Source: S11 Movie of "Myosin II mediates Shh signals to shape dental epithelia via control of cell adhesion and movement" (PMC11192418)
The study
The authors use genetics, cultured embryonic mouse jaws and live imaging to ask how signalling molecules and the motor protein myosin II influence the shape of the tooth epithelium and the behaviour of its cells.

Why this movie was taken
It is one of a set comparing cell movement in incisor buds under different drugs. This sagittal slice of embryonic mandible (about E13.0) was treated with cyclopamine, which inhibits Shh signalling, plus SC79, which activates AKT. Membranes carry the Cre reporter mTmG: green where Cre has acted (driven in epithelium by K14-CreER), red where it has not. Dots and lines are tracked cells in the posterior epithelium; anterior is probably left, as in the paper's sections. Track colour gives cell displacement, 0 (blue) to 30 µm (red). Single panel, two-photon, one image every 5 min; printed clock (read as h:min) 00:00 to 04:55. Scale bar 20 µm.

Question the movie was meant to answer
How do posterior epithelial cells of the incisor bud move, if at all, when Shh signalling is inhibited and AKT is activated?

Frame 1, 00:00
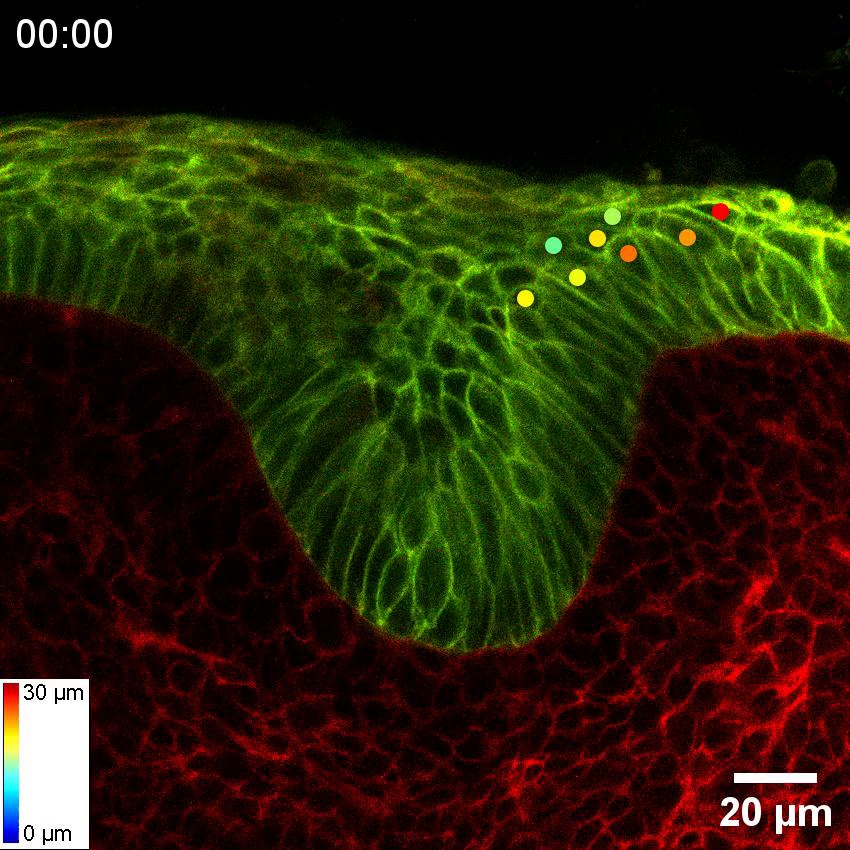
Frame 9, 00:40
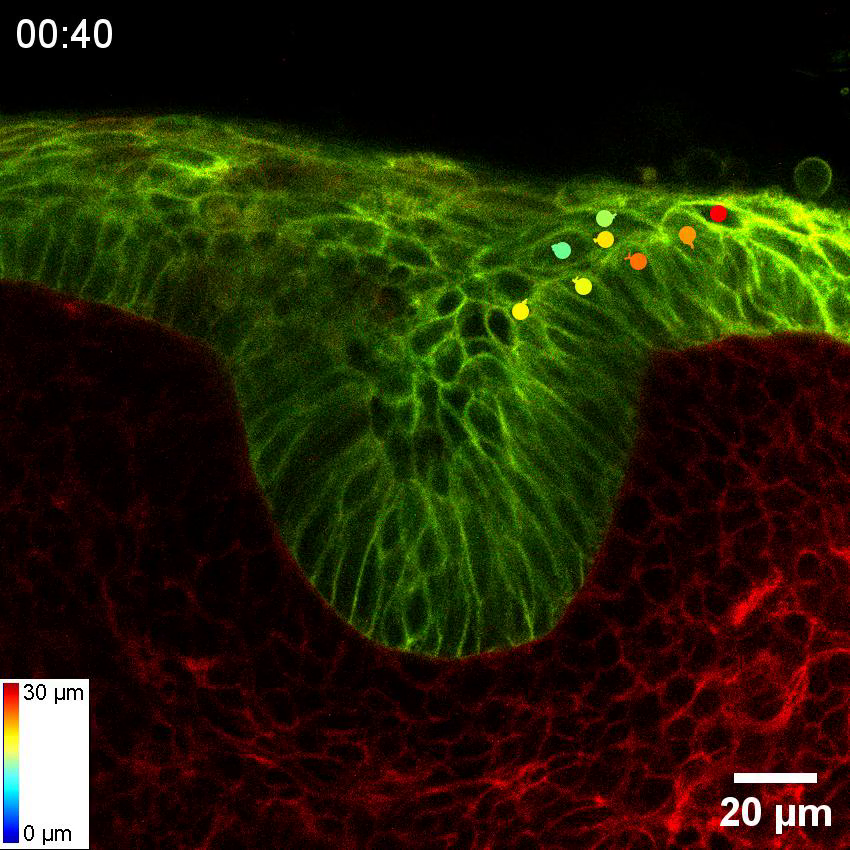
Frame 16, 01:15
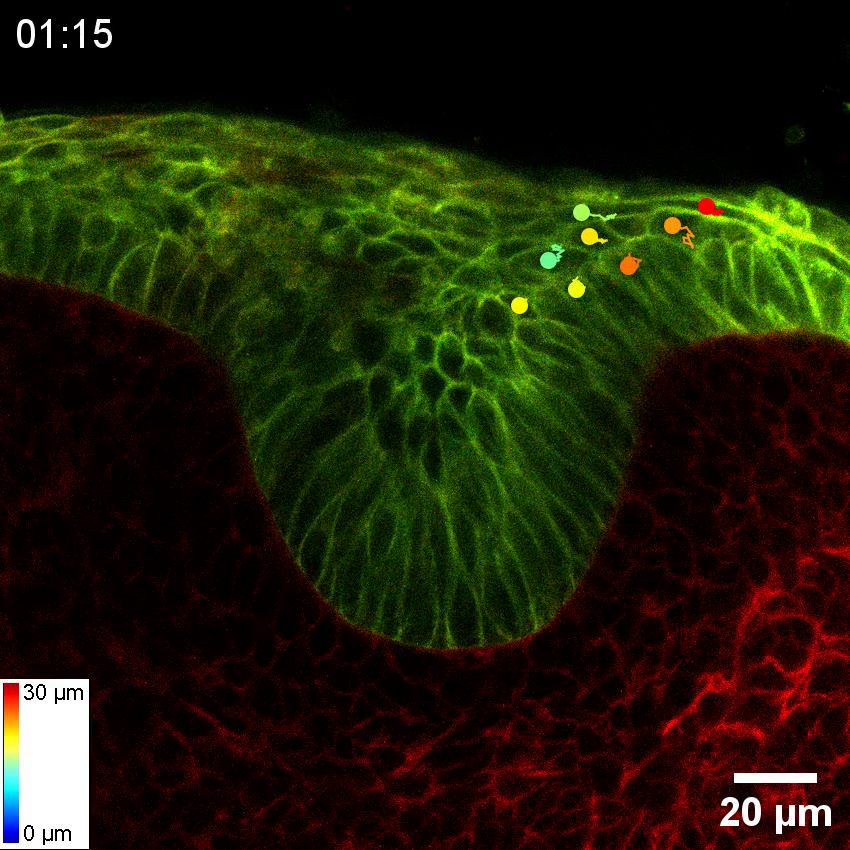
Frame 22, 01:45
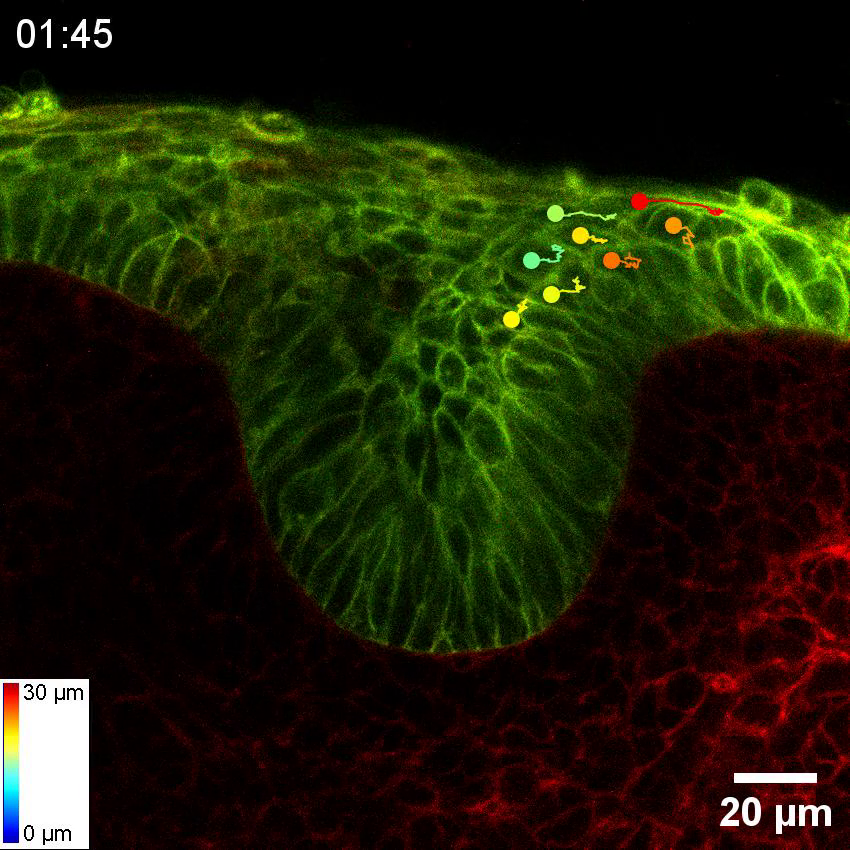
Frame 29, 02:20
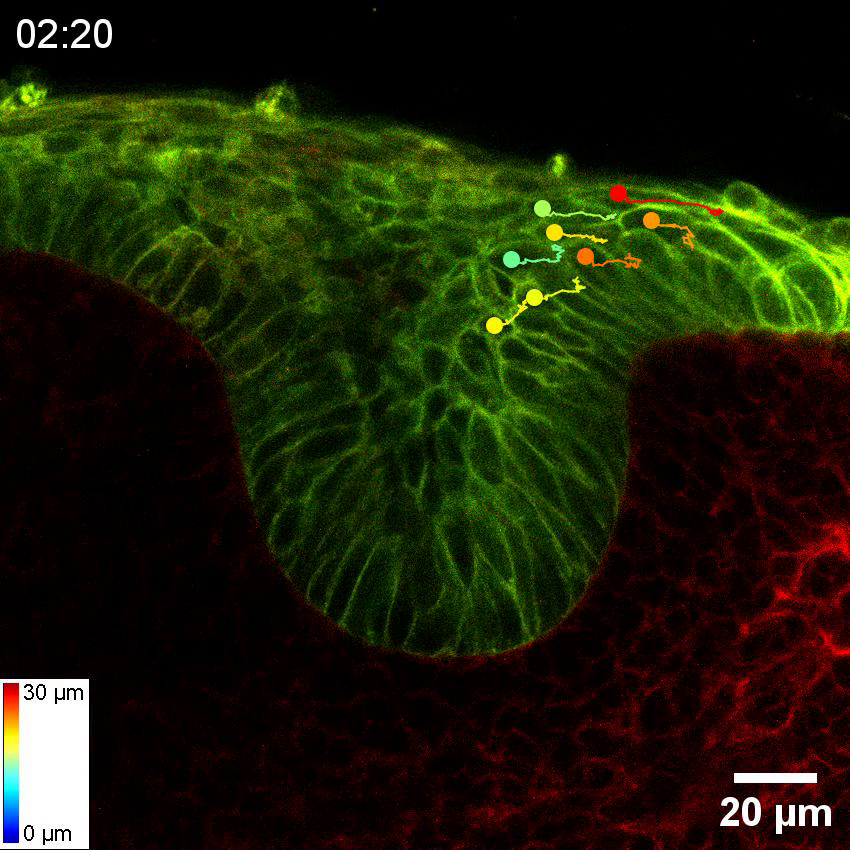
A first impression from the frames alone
The tracked posterior cells undergo nearly area-conserving convergent extension, not just forward migration. Frames: by eye, the group spans about 47 µm along the anterior-posterior axis and 22 µm in depth at 00:00, but about 26 µm and 41 µm at 04:20. A rough linear fit of start to end positions gives AP shortening to about half, depth extension of about 1.7-fold, little rotation and little area change. The superficial leader starts about 8 µm behind a tracked neighbour, ends about 10 µm ahead of it, and comes to lie above a cell that began about 26 µm in front, so cell order really changes. Inference: the cells converge and stack while advancing, which would turn an AP band into a deeper column and help narrow the neck. Other molar work describes suprabasal convergence and intercalation; here a similar strain appears on one flank despite the Shh block. Caveat: eight chosen cells, and one track passes through a division and gains about 5 µm.

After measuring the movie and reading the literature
Tooth-bud cells spread in depth while moving inward
In one drug-treated tooth bud, eight marked cells crowd together front to back and spread apart in depth as they move inward, but a similar depth spread occurs in an untreated bud, the paper already describes such convergent extension, and neither 'constant area' nor widespread changes of cell order are shown.

What cannot be tested comes first: one optical slice and one movie per condition cannot separate neighbour exchange from cell-shape change, fanning of the tissue or movement in z.

The first reader saw eight tracked posterior cells shorten as a group front to back and lengthen in depth, and read this as nearly area-conserving convergent extension with real changes of cell order. The geometry is right: 47 x 21 µm becomes 26 x 41 µm, an affine stretch of 0.49 by about 1.75 with little rotation. Depth extension survives in 8 of 8 leave-one-out fits. Shortening also survives without both suspect tracks (0.49, six cells), so the reader's own second refutation test does not sink it.

The stronger wording does not hold. The area factor ranges from 0.55 to 1.20 when single cells are dropped. Without the leader there is no AP shortening until after frame 41. Cell order flips by more than 2 µm in 2 of 28 pairs here and in none of the pairs in three other movies. The main flip rests on the superficial leader, whose marker runs 16 µm in 25 minutes while neighbours move about 5 µm or less and nearby surface texture shows no jump. It may slide along a long flat cell, though a fast cell remains possible. A division adds 8 µm to another track. Smoothing both gives 0.81 by 1.79. Dense flow gives 0.86 by 1.64 over the patch, and no AP shortening (1.01) at the dots, but it underestimates the fastest cells.

Depth extension is not peculiar to this treatment: dense flow gives 1.47 in ethanol, 1.46 in calyculin rescue and 0.71 in cyclopamine alone. Ethanol dots give weaker strain earlier, with shear. Part of the depth gain is layers parting: six upper cells rise 4.5 µm on average, two deep cells sink 9.9 µm, as tissue moves from a thin shoulder into a thick neck. I infer fanning flow with some sliding; cause is untested.

The paper already reports convergent, intercalating posterior movement, narrowing and deepening, uses the term convergent extension, and claims SC79 rescue. Fig 7n'' plots these tracks, with efficiency only. Molar studies describe suprabasal narrowing and deepening with cells passing one another, and telescoping. What is left is a modest addition: in four single movies, depth strain follows the rescue. Low interest.

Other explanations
1. Neighbour exchange is the main source of strain: about 30%. For: published tooth intercalation. Against: 13 dot-triangulation edges kept, 3 lost, 2 gained, and these dots are not all true neighbours. Untested.
2. The leader's overtaking is a marker slide or cell swap within long flat surface cells: about 60%. For: 16.1 µm in 25 min without a matching jump in adjacent surface texture or any other dot; by eye the dot slides in a long dark profile. Against: steps of 2-4 µm rather than one hop; the dot hides the cell; a fast superficial cell is possible. With only the leader smoothed it ends 3.8 µm behind the neighbour; with both smoothed, 3.5 µm ahead.
3. Drift or rigid rotation: about 5-10%. Around the burst the lower-bud and right-block shifts are at most 0.5 µm per frame, frames were registered, and the fitted change is non-rigid. Bending of the tissue is not excluded.
4. Cell-shape change: not excluded. Membrane coherence 0.35 to 0.47, axis still near AP, does not favour elongation in depth; crude test without segmentation.
5. Focus change or cells moving in z: not testable in one slice.

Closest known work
Nearest: PMC11192418, the source (opened): same movie and phenomenon, called convergent extension; differs in measuring path efficiency and neck/depth change, not group strain. PMC4784948 Panousopoulou and Green 2016 (opened): molar suprabasal tissue narrows and deepens by intercalation, cells stack vertically and can pass one another; differs in organ and no AKT rescue. PMC7217937 Li 2020 (opened): vertical telescoping, outer cells up and central cells down, Hedgehog needed; differs in organ and geometry. PMC13226030 and PMC4760321: search hits only, not opened. Left as new: only strain numbers for four single movies.

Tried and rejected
First dot linker failed; TV-L1 flow returned nothing, probably timed out, replaced by ILK flow. Tracker lost the leader in a check, re-tracked by hue in a check. S10 dots were partly lost early, n = 4-5. AP-order flips in other movies: 0 of 28 (S8), 0 of 36 (S9), 0 of 10 (S10) pairs, so the reordering seen here does not repeat, though many tracks end early. Area conservation rejected as not established. Thickness from a simple threshold is approximate. Not run: segmentation, 3D, and splitting strain into shape, rearrangement and division.

